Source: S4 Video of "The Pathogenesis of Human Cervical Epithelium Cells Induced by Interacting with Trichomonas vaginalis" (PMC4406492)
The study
The authors adapt the parasite Trichomonas vaginalis and the human cervical epithelial cell line Z172 to one shared medium (DMEM:YI-S, 2:1), grow them together, and examine the shape and gene expression of both.

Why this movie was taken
It is one of several time-lapse recordings of Z172 cells co-cultured with live T. vaginalis, filmed in Nomarski (DIC) or in fluorescence; this is a fluorescence one. Z172 cells were transfected with pAcGFP1-actin, so green reports the actin fusion protein in host cells. The label 'anti-actin (GFP)' is the authors' wording; no antibody is described. The paper describes no fluorescent label for the parasites. Co-cultures used about 10 parasites per host cell. Single panel, after an opening title card. The paper's still series are 30 min apart and co-culture was followed for about 10 h, but this movie's frame interval, start time and scale are not given. Many frames are repeats.

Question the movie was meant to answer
Does the shape or actin-GFP signal of individual Z172 cells change during co-culture with the parasite, and if so, how and when?

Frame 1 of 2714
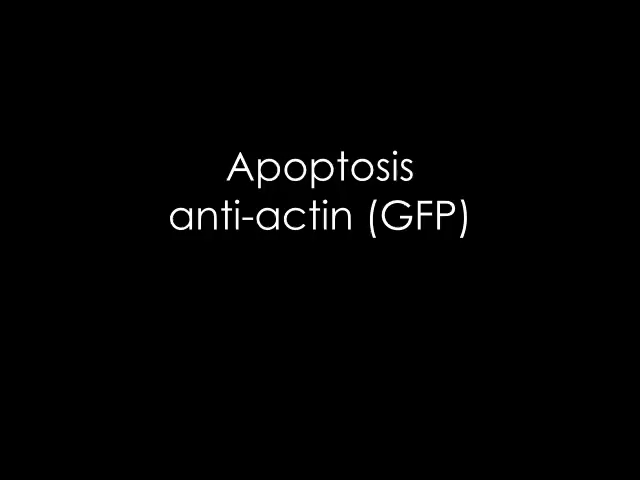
The system is a human cervical epithelial cell line, Z172, sharing medium with *Trichomonas vaginalis*, a flagellated parasite that colonises the urogenital mucosa. A healthy attached epithelial cell keeps its spread shape through cortical actin, stress fibres and adhesions to substrate and neighbours, with actin constantly exchanging between monomer and filament. AcGFP1-actin joins both pools, so its signal reports where actin is concentrated and outlines the transfected cell, but diffuse monomer and cell thickness contribute too. In other work, trichomonads adhere to host cells, turn amoeboid, and damage them through secreted proteases, pore-forming proteins and contact-dependent nibbling; host cells can die by apoptosis, as reported in another cervical line [PMC5748870], or by lysis. These predict different actin behaviour: apoptosis usually brings actomyosin contraction, rounding and blebbing while the membrane still holds, whereas lysis should let soluble actin-GFP escape and the signal drop abruptly. The parasites are unlabelled, so contact is best read from the authors' paired Nomarski recording of this same field, which runs in step with this one.

No cell is visible yet; the frame is a title card, so the starting state of the host cells is unknown. Its word "Apoptosis" is the authors' interpretation, which actin-GFP alone cannot prove without a marker such as caspase activity or annexin V. Rounding could equally reflect detachment, mitosis or light damage.

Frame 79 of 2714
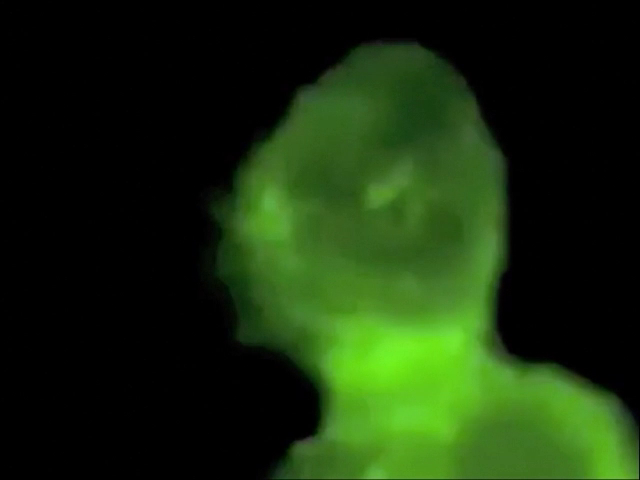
The transfected Z172 cells begin this record attached and apparently intact. They hold actin-GFP throughout the cytoplasm and show no obvious blebbing, so lysis has not emptied them. At least two cells seem to be joined. One is broad and fully in view, and a neighbour is cut off by the field edge; each has a dimmer rounded interior, probably the nucleus, from which actin-GFP is partly excluded.

The strongest signal fills the neck between them. Junctional actin, which braces adhesions in other epithelia, could contribute, but overlapping or thicker cytoplasm would look the same, and the blur hides individual filaments. A late cytokinetic bridge seems unlikely because the neck is so wide. On its free side the upper cell has a thin, ragged margin with a brighter patch behind it, which may be a protruding or a retracting edge.

As this is the first view of the cells, it is only a baseline: no response to the unlabelled parasites can yet be claimed, and earlier exposure may already have shaped them.

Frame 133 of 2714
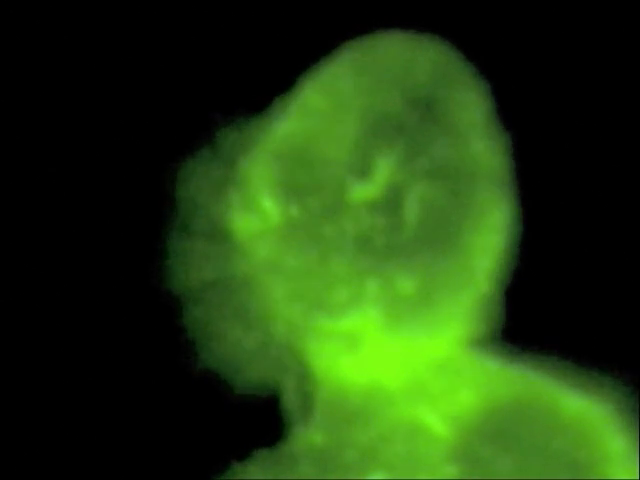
The upper Z172 cell holds a thin sheet weakly positive for actin-GFP along its free side, and shows no rounding. The sheet first shows as separate ragged lobes with faint radial ribs, which then widen and merge into a continuous fan reaching down to the neck. The brighter patch behind it hardly moves, so the sheet lies ahead of a stationary cell body.

This looks like a lamellipodium, where Arp2/3-branched actin usually pushes the membrane forward; a bleb would more likely be smooth and domed. How much it truly advances is uncertain. Both cells brighten together, and in the paired Nomarski recording faint radial ribs already lie in parts of this zone by about frame 96, before actin-GFP fills it, so rising display gain probably reveals a sheet that was partly there.

The strongest signal gathers at the upper part of the neck, perhaps junctional actin or overlapping cytoplasm. The cell keeps its actin-GFP, arguing against lysis. The Nomarski recording shows no parasite in the field during this interval, so the sheet does not need a parasite touching the cell, although earlier or diffusible effects remain possible.

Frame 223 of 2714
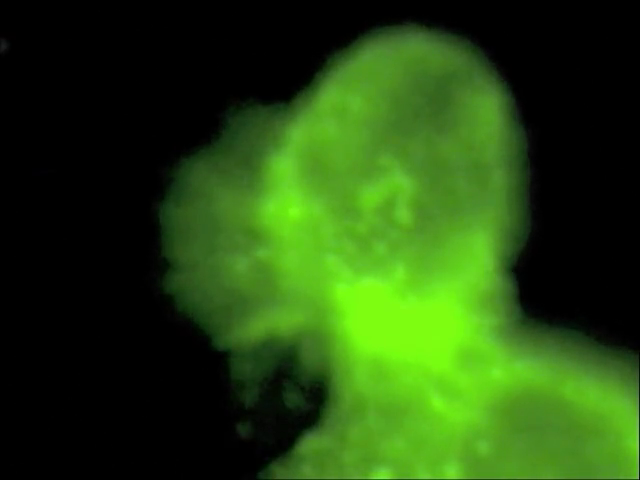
The upper Z172 cell still holds a spread sheet, but its actin is being redistributed as the first parasites arrive. Actin-GFP at the neck condenses from an uneven band into a compact, saturated block, while a tail toward the neighbour appears and then fades. Contractile or junctional actin could do this, as could thickening cytoplasm; saturation hides how much actin is added. This begins before any parasite enters the field, so touch did not start it.

From about frame 176 faint granular bodies enter, and by about 206 one lies in the notch below the sheet, against both cells. The paired Nomarski recording shows these are trichomonads, each granular cluster lying inside a motile parasite. They glow before touching the cells in view, so the signal is probably autofluorescence or material taken up elsewhere, not actin-GFP bitten from these cells here.

Once the parasite settles, the sheet's lower margin withdraws from the neck and forms a brighter ridge, likely a ruffle or fold. The timing makes contact a plausible trigger for this local retraction, though a single event cannot prove it. Retained signal and no clear blebbing argue against lysis or advanced apoptosis.

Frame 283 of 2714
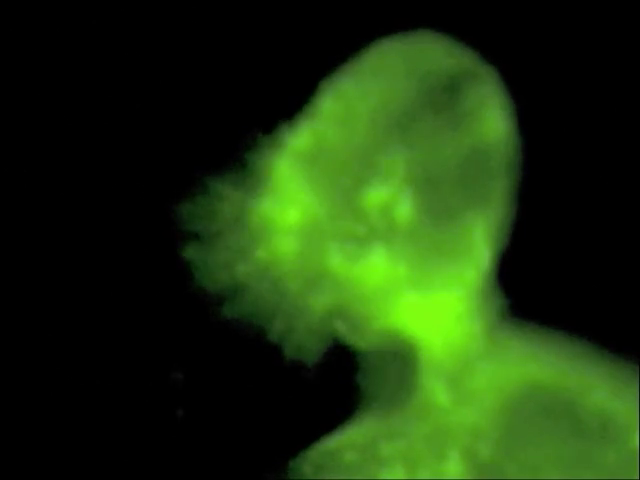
The two Z172 cells lose much of their connection while a parasite is lodged in the notch between them. The strongly labelled neck, steady until the parasite arrived, roughly halves in width, mainly from the notch side, and its saturated actin-GFP shrinks to a small block, leaving a separate patch in the upper cell body. The parasite may be prising the cells apart or weakening their adhesion; tension between the cells or actomyosin contraction could also open a gap that it merely fills.

The granular fluorescence in the notch soon disappears, but in the paired Nomarski recording the parasite stays there throughout, so loss of its glow does not mean it has left. By the end it is putting out a thin extension toward the neck, and the dim, smooth-edged web in the notch matches that extension's outline; host signal there is probably thin cytoplasm over or under the parasite. The ring-like body that appears farther out is a second trichomonad, which also loses its signal.

The upper cell's sheet withdraws along its outer side, and its rim becomes serrated, as if held at scattered adhesions. Meanwhile short projections beside the neck widen into a new lobe, so withdrawal there is temporary, more like lamellipodial turnover than collapse. Both cells retain actin-GFP without clear blebbing, which still argues against lysis.

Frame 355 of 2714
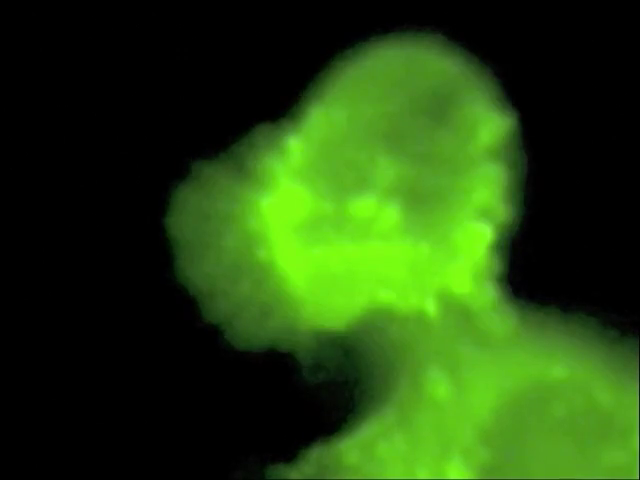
The upper Z172 cell is losing its hold on its neighbour as a parasite spreads between them. In the paired Nomarski recording the trichomonad in the notch flattens a long extension across the gap, reaching most of the way across by about frame 321, and the dim zone between the two cells follows its outline. Over the same time the compact actin-GFP block leaves the neck and broadens into a transverse band across the upper cell's base, with a sharp edge against the dimmer gap. Such amoeboid spreading could pry or digest the adhesion, but the cells may also be contracting away and leaving room for it. Actomyosin contraction probably gathers the band; piled-up cytoplasm would also brighten it, and the late brightening of both cells makes an actin gain hard to judge.

The opposite sheet first stays ragged, then rounds out and extends again, so protrusion coexists with retraction, as in a polarising cell.

Small actin-rich knobs come and go along the cell's other flank, which borders a third cell without actin-GFP. They may be ruffles, retraction folds or small blebs regaining cortex. They begin before a second parasite presses into that border from about frame 321, so they do not need its contact. Retained signal and renewed protrusion argue against lysis or advanced apoptosis.

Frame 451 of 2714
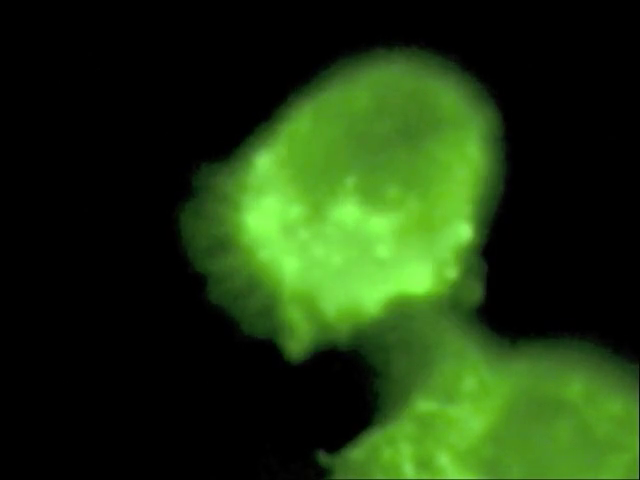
The upper Z172 cell is becoming more compact and begins to bleb at its base while parasites are pressed against it, probably through rising cortical actomyosin tension. Its far margin draws in, and the actin-rich base changes from a shallow arc to a bulging lobe, then an oblique ridge, and finally a broader, granular zone. The recording jumps near frame 366: both cells change brightness at once and the band resolves into several patches, so intensity cannot be compared across that point.

After the jump, small rounded knobs stand out along the base beside the notch, and others appear and vanish on both flanks. In the paired Nomarski recording many are smooth, round beads, which makes them early blebs more than folds. The first cluster lies next to the trichomonad still lodged between the cells, while others sit on the flank toward the third cell until about frame 441; contact therefore comes before and during the onset of blebbing, which fits a trigger without proving one.

A faint, thin zone still links the thick bodies, around and beyond the parasite. The opposite sheet is smaller but keeps radial ribs and a ragged edge, so adhesion and protrusion persist and this is not terminal collapse.

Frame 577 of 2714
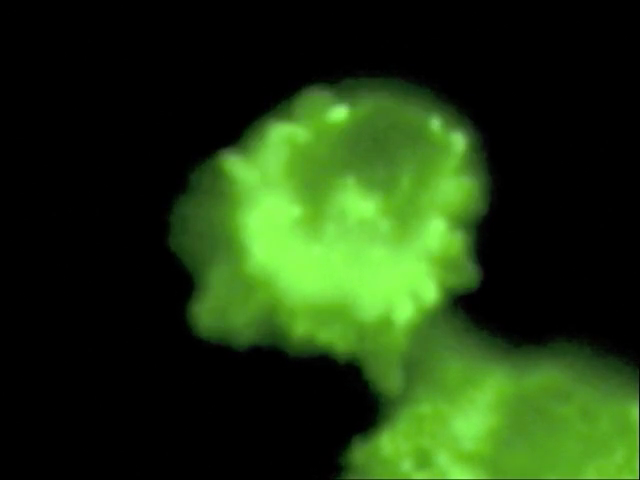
The upper Z172 cell has moved from local edge activity to contraction and blebbing around much of its margin. Its far side draws in, and actin-GFP foci appear first at one point on the rim and then along both sides of the upper body, just inside a dim outer zone. They may be contracting cortical foci, bleb necks or folded membrane. The actin-rich base thickens into a crescent around the probable nucleus.

Smooth lobes bulge and subside toward the neighbour. The largest, a blunt, evenly filled tongue, extends into the notch and soon shortens into a broader, scalloped fringe. The paired Nomarski recording shows round, smooth blebs here, as expected when cytoplasm is pushed out by pressure and pulled back as cortex reforms, while a thin ribbed sheet still lies flat beside them.

The parasite in the notch leaves by about frame 471, and blebbing then spreads without any parasite touching this cell in view. Continued contact is therefore not needed, although the earlier contact may have set it off. Another trichomonad stays against the neighbour, which changes little beyond losing a small marginal spike, so touch alone does not make every cell bleb. Retained actin-GFP argues against lysis; early apoptosis is plausible but unproven.

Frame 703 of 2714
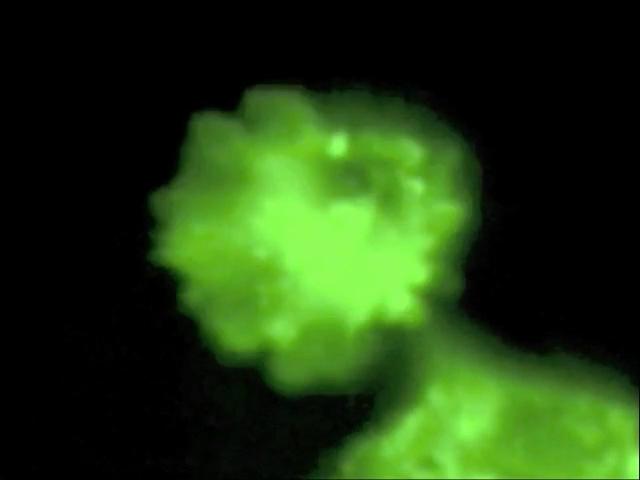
The upper Z172 cell now cycles rapidly between protrusion and retraction along the side away from its link to the neighbour, and ends in a larger fringe of rounded lobes. The tongue in the notch is reabsorbed first. The margin then stretches into a sharp point and a square corner; later a dim, multi-lobed bulge pushes from the base and merges into a broad lobe, and scallops spread up the flank. The paired Nomarski recording shows both sources: round blebs rise and fall over a thin, ribbed sheet that stays spread on the substrate, so pressure-driven blebbing with cortex reassembly runs beside a surviving lamella, and the point and corner combine the two.

The actin-poor area, probably the nucleus, shrinks late as actin-GFP patches crowd over it and the rim foci move inward. Cortical contraction or folding above the nucleus could explain this; nuclear condensation would need a DNA stain.

The link to the neighbour has faded to a thin web, and the neighbour hardly changes although a parasite rests against it until about frame 640. None is attached to the upper cell, so the blebbing now sustains itself. The retained signal argues against lysis; apoptosis remains unproven.

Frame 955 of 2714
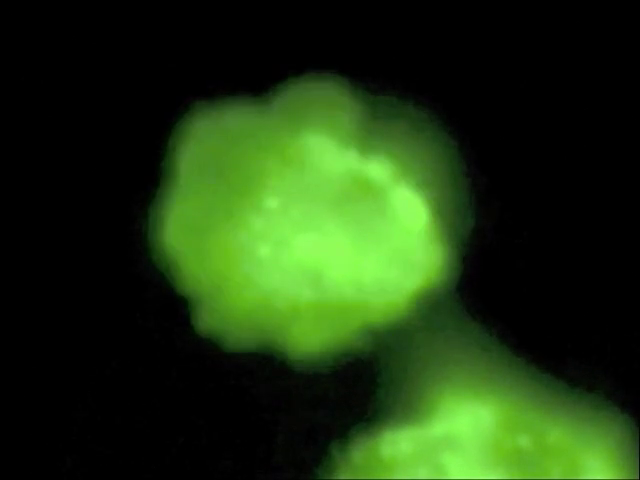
The upper Z172 cell keeps blebbing vigorously while part of it remains spread, and its thick body rounds into a more compact mass with fewer, broader lobes. At its base, a smooth, dim dome bulges out beside actin-rich foci, shrinks, and is followed by new lobes nearby. That fits cytoplasm pushed through a weakened cortex and retrieved as actin reassembles. On the opposite side a large, actin-poor lobe appears and later fills with signal. In the paired Nomarski recording this is mostly a thin, flat, ribbed sheet with blebs rising over it, so adhesion and probably lamellipodial protrusion survive on that side. Slender fingers, perhaps retraction fibres or narrow blebs, appear briefly.

The probable nuclear area reopens before being obscured again, so its earlier shrinkage was probably cortical overlap, not condensation. The saturated actin-GFP mass finally breaks into a softer central haze with a bright arc facing the thin outer zone. Cortical redistribution or rounding could explain this, but late defocus also smooths both cells.

The neighbour's thick body draws back slightly, lengthening the dim web between them. Both cells retain actin-GFP, so lysis remains unsupported; the blebbing fits apoptosis without proving it, and no parasite is attached to the upper cell.

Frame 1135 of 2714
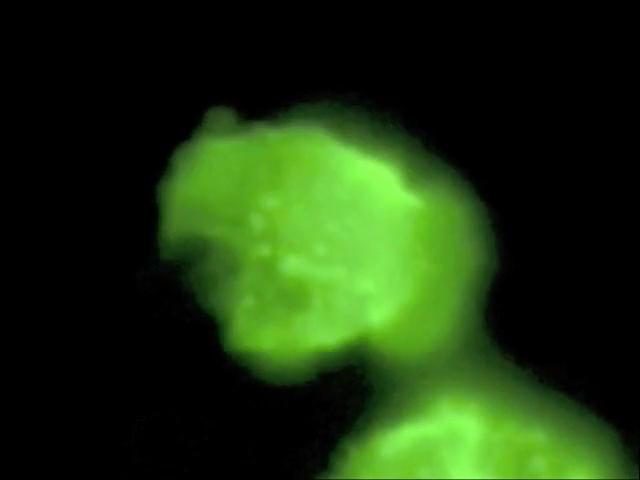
A parasite attaches to the blebbing upper Z172 cell, and the cell's margin reorganises around it. A granular, weakly fluorescent cluster, which the paired Nomarski recording identifies as a trichomonad, settles on the free flank by about frame 1051. The cell draws inward there while broad lobes bulge on either side, leaving a notch around the body. Local cortical contraction pushing cytoplasm into neighbouring blebs could do this, as could the parasite pressing on the cell.

The granules fade and a dim film partly refills the notch, yet the Nomarski image shows the parasite still seated there. Bleaching of a newly arrived, weakly fluorescent parasite is a plausible reason. It glowed before it attached, so the signal is not host actin-GFP gained in this contact, and nibbling is not visible. Blebbing was already under way, so this encounter cannot have started it.

On the side facing the link, a lobe later fills the dim outer zone. Small foci and an actin-rich bar keep their arrangement, so the earlier central haze was probably mostly defocus. Retained actin-GFP and reversible lobes argue against lysis; apoptosis remains unproven. The neighbour barely moves, though an arc of signal sharpens near its tip.

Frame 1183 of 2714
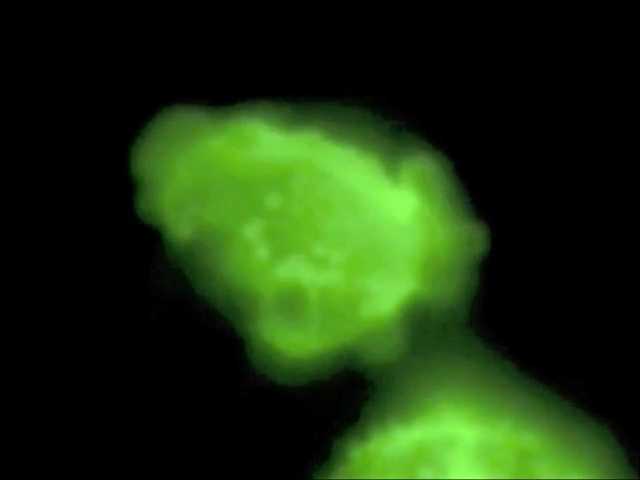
The upper Z172 cell is still blebbing around most of its margin, and its cortex now appears to rebuild inside the blebs. At the far end a small knob swells into a smooth, dim dome, a second dome rises beside it, and the two areas broaden. Actin-GFP then forms a brighter rim around a dimmer interior before a new faint dome emerges beyond it. This sequence fits pressure-driven cytoplasm entering a weakly supported bleb, followed by actin recruitment and probably myosin contraction, as proposed for blebs in other cells [PMC4632591], though a folded edge could also brighten. Successive blebs leave the cell elongated at this end, while smaller lobes turn over at its base and link-facing flank.

The flank notch persists and the paired Nomarski recording shows the parasite still seated in it, although its granules no longer fluoresce visibly. The dim film that partly fills the notch is probably thin or out-of-focus host cytoplasm beside the parasite. The inner foci and bar largely hold together, perhaps as stable actin aggregates or adhesions, beside a small round actin-poor spot; a ring-like outline in the Nomarski image at the cell base makes a vacuole likely. Such active cortical repair and retained signal argue against lysis; apoptosis remains unproven. The neighbour shows no blebbing.

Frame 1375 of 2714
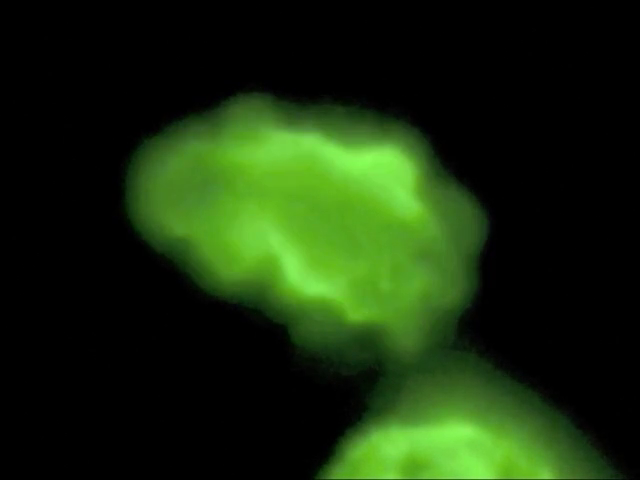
The upper Z172 cell now shifts its contraction between regions, moulded on one side by the parasite attached to it. Its free flank caves in until the body is kidney-shaped; in the paired Nomarski recording the trichomonad sits in that hollow, then moves round to the base by about frame 1341. The hollow flattens as it leaves, so parasite contact probably maintained it, together with cortical contraction. Meanwhile a dim dome at the far end shrinks to knobs, refills with actin-GFP and swells again. Near frame 1296 the base briefly throws a slender, actin-GFP-filled tongue toward the neighbour, beside the parasite, and takes it back; a narrow bleb or a pulled tether could look like this.

Along the opposite side an actin-rich arc thickens into a bar. By the end, two irregular ridges flank an elongated actin-poor zone, probably the nucleus. Cortical actomyosin squeezing cytoplasm toward the ends would explain this, though membrane folds would also look bright. The inner foci and bar fade into these ridges, so they were less stable than I suggested, and the vacuole-like spot is lost from view.

Another parasite, briefly fluorescent, passes beside the neighbour. The neighbour draws back slightly and small dark spots become clearer in it, perhaps vacuoles or a focus change. Retained signal argues against lysis; apoptosis remains unproven.

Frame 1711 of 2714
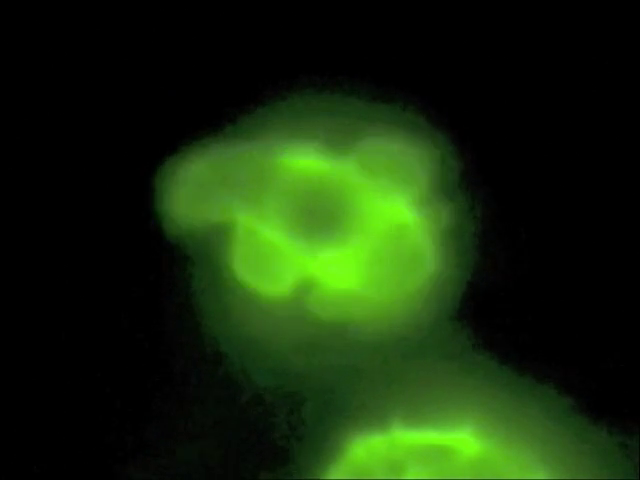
The upper Z172 cell is rounding up while its cortex is repeatedly breached by blebs and rebuilt. The attached parasite leaves by about frame 1411 in the paired Nomarski recording, showing briefly as a bright spot below the cell, and blebbing continues without it, so the cycle does not depend on sustained contact. Actin-GFP first forms a nearly continuous shell around the body, so the two "ridges" I described were probably parts of one contracting cortex. A dim dome at the far end narrows at its neck and is reabsorbed, then new domes emerge outside the shell. Next, actin gathers into a thick basal crescent beside a swelling lobe, disperses, and returns as patches and partial rims among several lobes. Cortical tension driving cytoplasm out, followed by actin recruitment, fits this cycle.

The actin-poor central zone becomes smaller and round, perhaps because the nucleus rounds with the cell; condensation is unproven.

The neighbour keeps its shape without blebbing, although an actin arc and dark spots sharpen inside it. The recording jumps near frame 1521, and a haze widens around both cells at that moment, so changed exposure or focus is likelier than leakage. Continued cortical remodelling argues against lysis; apoptosis remains unproven.

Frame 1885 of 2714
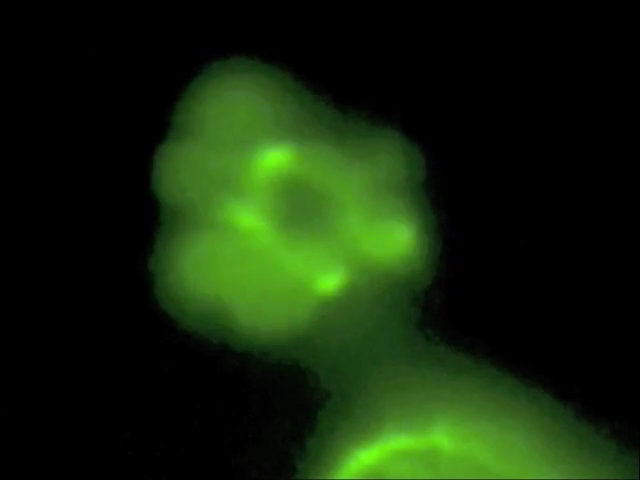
The upper Z172 cell has moved from local blebs to whole-body contractions that throw its cytoplasm from side to side. A ring of small lobes and actin-GFP foci around the probable nucleus gives way to a dense actin mass on the free side, with a broad lobe opposite. The pattern then reverses: a huge lobe fills the free side while knobs tighten on the other, and it flips again before the cell ends multi-lobed. In other rounded, poorly adherent cells, actomyosin contracting on one side drives cytoplasm through weaker cortex opposite, and that is probably the process here, though rolling or a focus change could add to it.

The actin-poor centre stays small and round, so it shows no progressive condensation. The dim link to the neighbour narrows, suggesting further loss of attachment, although shrinking out-of-focus haze could contribute. The neighbour keeps its actin arc without blebbing. Such forceful, reversible contraction argues against lysis; apoptosis remains unproven, and no parasite is evident.

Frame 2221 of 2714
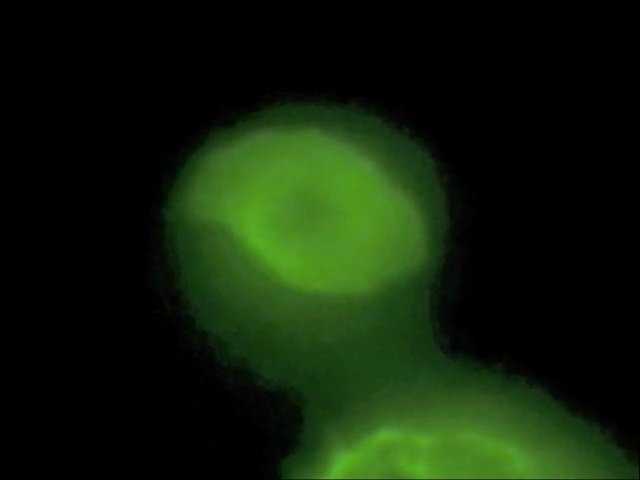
The upper Z172 cell passes from vigorous blebbing to near-stillness, suggesting that its actomyosin cortex is no longer cycling between contraction and repair. At first a huge lobe fills the flank toward the third cell while foci and an arc tighten on the other side; the arrangement then alternates, with lobes on the free side, the far end and both flanks. The last large bleb is taken back at about frame 2106. Afterwards the cell becomes a smooth lens with one blunt projection, and over the last third or so its outline barely changes.

Its foci and arcs dissolve into an even actin-GFP signal, as filament disassembly or loss of contractility, perhaps from ATP depletion, would produce. The probable nucleus also loses contrast, so actin-GFP may be entering it or cytoplasm may overlie it. Defocus could contribute, but the neighbour's arc and dark spots stay sharp. Late apoptosis or early necrosis is plausible, as is temporary relaxation; the retained signal still argues against complete lysis.

Granular bodies pass the far end near frames 2001 and 2061. The paired Nomarski recording shows trichomonads sliding along the cell there without staying. Blebs continue after each pass, so neither stopped them at once, though a delayed effect cannot be excluded. The neighbour's arc extends into a scalloped outline without blebbing.

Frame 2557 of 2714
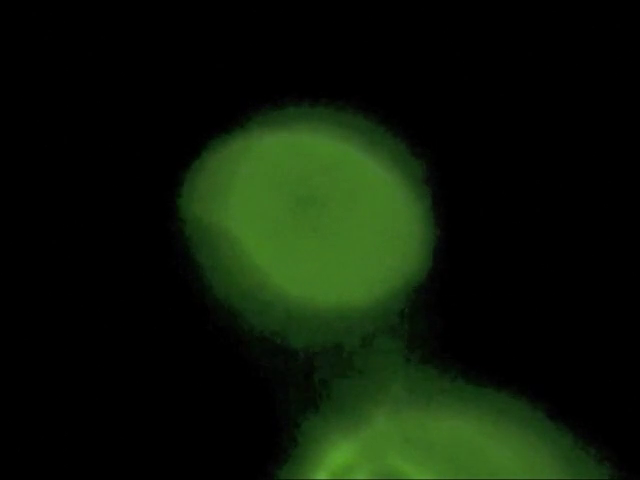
The upper Z172 cell does not resume blebbing; it stays quiet, swells slightly and loses internal actin structure. That makes the temporary relaxation I allowed for less likely. Its base bulges gradually toward the neighbour and the body ends fuller and rounder, still with a blunt lobe at one end. Water entry after ATP loss or membrane damage could cause this, as in secondary necrosis, though passive flattening is possible. Actin-GFP evens out until the nuclear area is only a small faint spot, probably through filament disassembly and failing compartment barriers, or cytoplasm lying over the nucleus.

The signal dims gradually in both cells, so bleaching or lower exposure explains it better than abrupt lysis; slow leakage could be hidden. The link breaks up as the surrounding haze shrinks, so much of the late "web" was probably out-of-focus light.

The neighbour's scalloped arc now fades to a smooth rim with one bright patch, without blebbing: its actin may be reorganising, or focus has shifted. No parasite is evident, and apoptosis remains unproven.

